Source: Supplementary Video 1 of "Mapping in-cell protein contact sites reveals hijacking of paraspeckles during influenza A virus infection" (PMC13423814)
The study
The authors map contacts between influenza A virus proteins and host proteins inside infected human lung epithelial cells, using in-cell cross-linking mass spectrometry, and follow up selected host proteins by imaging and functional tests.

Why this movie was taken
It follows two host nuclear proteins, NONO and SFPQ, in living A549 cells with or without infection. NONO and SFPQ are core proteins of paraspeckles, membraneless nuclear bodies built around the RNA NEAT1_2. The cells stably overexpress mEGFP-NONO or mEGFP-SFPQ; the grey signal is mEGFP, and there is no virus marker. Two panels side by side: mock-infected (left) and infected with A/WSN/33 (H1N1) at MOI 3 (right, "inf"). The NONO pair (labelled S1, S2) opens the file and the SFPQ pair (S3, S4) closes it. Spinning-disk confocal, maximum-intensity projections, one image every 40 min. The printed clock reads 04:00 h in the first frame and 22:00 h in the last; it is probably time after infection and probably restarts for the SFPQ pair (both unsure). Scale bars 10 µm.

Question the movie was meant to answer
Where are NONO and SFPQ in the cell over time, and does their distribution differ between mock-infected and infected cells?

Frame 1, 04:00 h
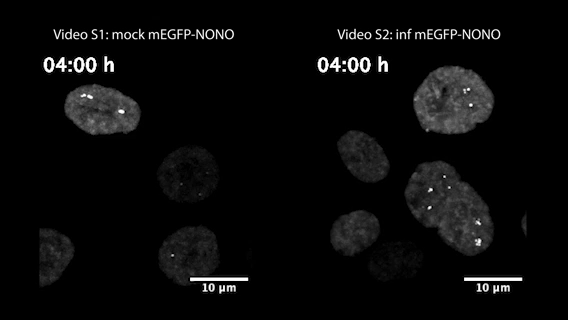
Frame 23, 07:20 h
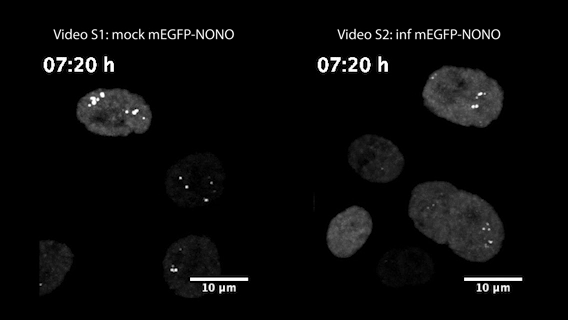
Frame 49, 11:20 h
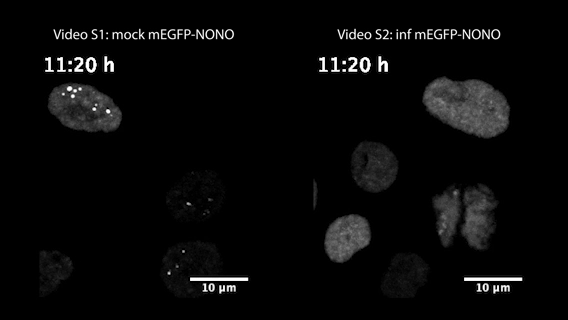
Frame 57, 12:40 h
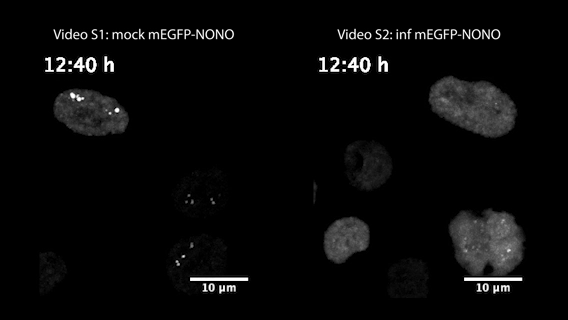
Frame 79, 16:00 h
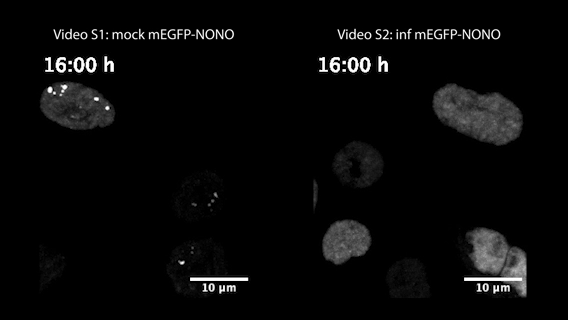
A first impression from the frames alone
Infected-culture nuclei lose paraspeckle-like foci after an initial gain, while NONO or SFPQ stays nuclear. Seen: NONO foci brighten in both cultures until about 05:20-06:00. Infected-culture foci then break from tight clusters into smaller spots and vanish, nucleus by nucleus, by about 11:20. SFPQ foci in different cells thin out mostly by 06:40. Mock foci persist to 22:00. Nucleoplasmic signal remains and no export is seen at this stage. Known: paraspeckles need continuing NEAT1_2 synthesis. Inference: whole paraspeckles collapse once usable NEAT1_2 scaffold falls below a threshold. The early gain followed by loss suggests a stress response that infection later overrides. SFPQ foci seem to go earlier than NONO foci, but the cells differ.

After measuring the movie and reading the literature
Flu-infected nuclei lose their NONO and SFPQ spots
In this movie all four infected-culture nuclei (one a touching pair) that began with bright NONO or SFPQ spots lost nearly all of them within hours while the protein stayed in the nucleus, and none of six mock nuclei did; this loss is the source paper's own result.

This movie has no virus marker and no NEAT1_2 label, so it shows what happens to the tagged proteins and cannot show why.

Paraspeckles are nuclear bodies built by NONO, SFPQ and other proteins on the long RNA NEAT1_2. In the infected panels, 4 of 4 units that start with foci (a NONO nucleus, a touching NONO pair counted as one, two SFPQ nuclei) lose nearly all of them; 0 of 6 mock nuclei do. The NONO pair falls from 20 kilo-units at 04:40 to zero by 08:40, the NONO top nucleus by about 10:00-11:20, and both SFPQ nuclei lose most signal by 06:00, one keeping flickering specks until about 12:00. The nucleoplasm of infected nuclei stays level meanwhile and no signal appears outside the nucleus, so bleaching and export do not explain the loss.

Two parts of the first reading do not hold as written. The early gain is not special to infection: 5 of 6 mock nuclei gain 1.5-3.8 times by 05:20, while one halves before recovering, and the infected SFPQ nuclei gain only 0-40% depending on threshold. A response to medium or imaging that infection interrupts is simplest, though untested. The break-up of clusters is not robust either. At one setting both NONO units go to more, smaller spots, but neither SFPQ nucleus does, the result depends on threshold, and the same rule is met in all six mock nuclei at some time without loss.

The cause is inferred from the paper. Its qPCR shows no clear fall in NEAT1_2 at 6-9 hpi, when foci go, and it states that disassembly precedes NEAT1 downregulation. That favours NP and NS1 acting on the proteins first, over a simple scaffold threshold. The amplicon cannot tell intact from cut or spliced RNA, and NEAT1_2 splicing is reported in influenza infection, so loss of usable scaffold remains possible.

The central result is the source paper's. It reports redistribution of both tagged proteins to the nucleoplasm and loss of NEAT1_2 FISH foci by 8 hpi, which also shows that whole bodies are lost and not only the tagged proteins. I looked at Figs 4-6 and Extended Data Fig 8; Supplementary Fig 4 was not available. What remains is small: live timing in four units, continued growth of mock foci, and a possible lead of SFPQ over NONO of about 0.6-2.3 h, between different cells in one field each and contradicted in part by the late SFPQ specks. A faint return of spots in the retracting NONO pair was seen once.

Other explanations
1. Scaffold-threshold collapse (first reader). For: PA-X and alpha-amanitin reduce paraspeckles. Against: bulk NEAT1_2 not clearly lower when foci vanish, and alpha-amanitin took 20 h. The amplicon cannot see cut or spliced RNA, so loss of usable full-length scaffold stays open. About 25%.
2. Infection-induced NEAT1_2 splicing removes usable scaffold. For: PMC9591066 reports such splicing in influenza. Against: not measured in WSN-infected A549; same reports have NEAT1_2 upregulated. About 10%, overlaps 1.
3. Artefact (bleaching, focus, display scaling). Against: infected nucleoplasm steady, the same nuclei's early frames are a positive control, and mock foci persist although mock nucleoplasm dims more (72 to 47 in NONO top). For: panels look differently scaled and mock foci partly saturate, so sizes cannot be compared across panels. Under 3%.
4. Early gain is triggered by virus. For: 4 hpi rise in Calu-3 NEAT1_2 CV and HBEpC paraspeckle number. Against: mock gains as much or more, and A549 FISH shows no rise at 4 hpi. About 20%.
5. SFPQ bodies go before NONO bodies. For: half-loss about 0.6-2.3 h earlier in 2 of 2 SFPQ nuclei than in 2 of 2 NONO units. Against: different lines, cells and fields, no infection marker; the low SFPQ nucleus keeps specks to about 12:00, later than the NONO pair. About 15%.
6. Infection-specific splitting before loss. Seen in 2 of 2 NONO units at one setting, 0 of 2 SFPQ, and not robust to threshold or distinct from mock. About 15%.

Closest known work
Nearest: PMC13423814 (source, opened): same loss and nucleoplasmic redistribution, plus NEAT1_2 FISH and mechanism. Left over: per-nucleus live timing in 4 units, and that mock foci keep growing.
PMC11086011 (review, passages opened): influenza raises NEAT1 about four-fold and increases paraspeckles, SFPQ moving in; opposite direction, and the source paper saw loss in HeLa.
PMC9591066 (passages opened): influenza induces NEAT1_2 splicing and upregulation; RNA level, no loss of foci in the passages read.
PMC4744033 (passages opened): PA-X degrades Pol II transcripts, including nuclear non-coding RNAs; no NEAT1 passage returned.
PMC13211404 (passages opened): HSV-1 moves paraspeckle proteins into replication compartments in neuronal cells; cites a NEAT1_2 peak near 4 hpi in HSV-1-infected HeLa and MEFs. Different virus and outcome.

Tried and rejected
Splitting as an infection-specific step: looked convincing at a relative threshold, but a preset rule at two fixed thresholds did not reproduce it in the pair and fired in mock too; withdrawn. First segmentation merged nuclei with clock text; redone. Foci percentages in dim mock nuclei are inflated by a falling denominator, so raw signal in fixed boxes was used; box totals of the mock NONO mid and low nuclei fall by about two thirds or more, so their late values are less secure. NONO top after about 18:00 is cell shrinkage, not paraspeckles. Export as cause of loss: rejected. One script returned nothing and was rerun. Literature searches found no live record of paraspeckle loss in influenza.

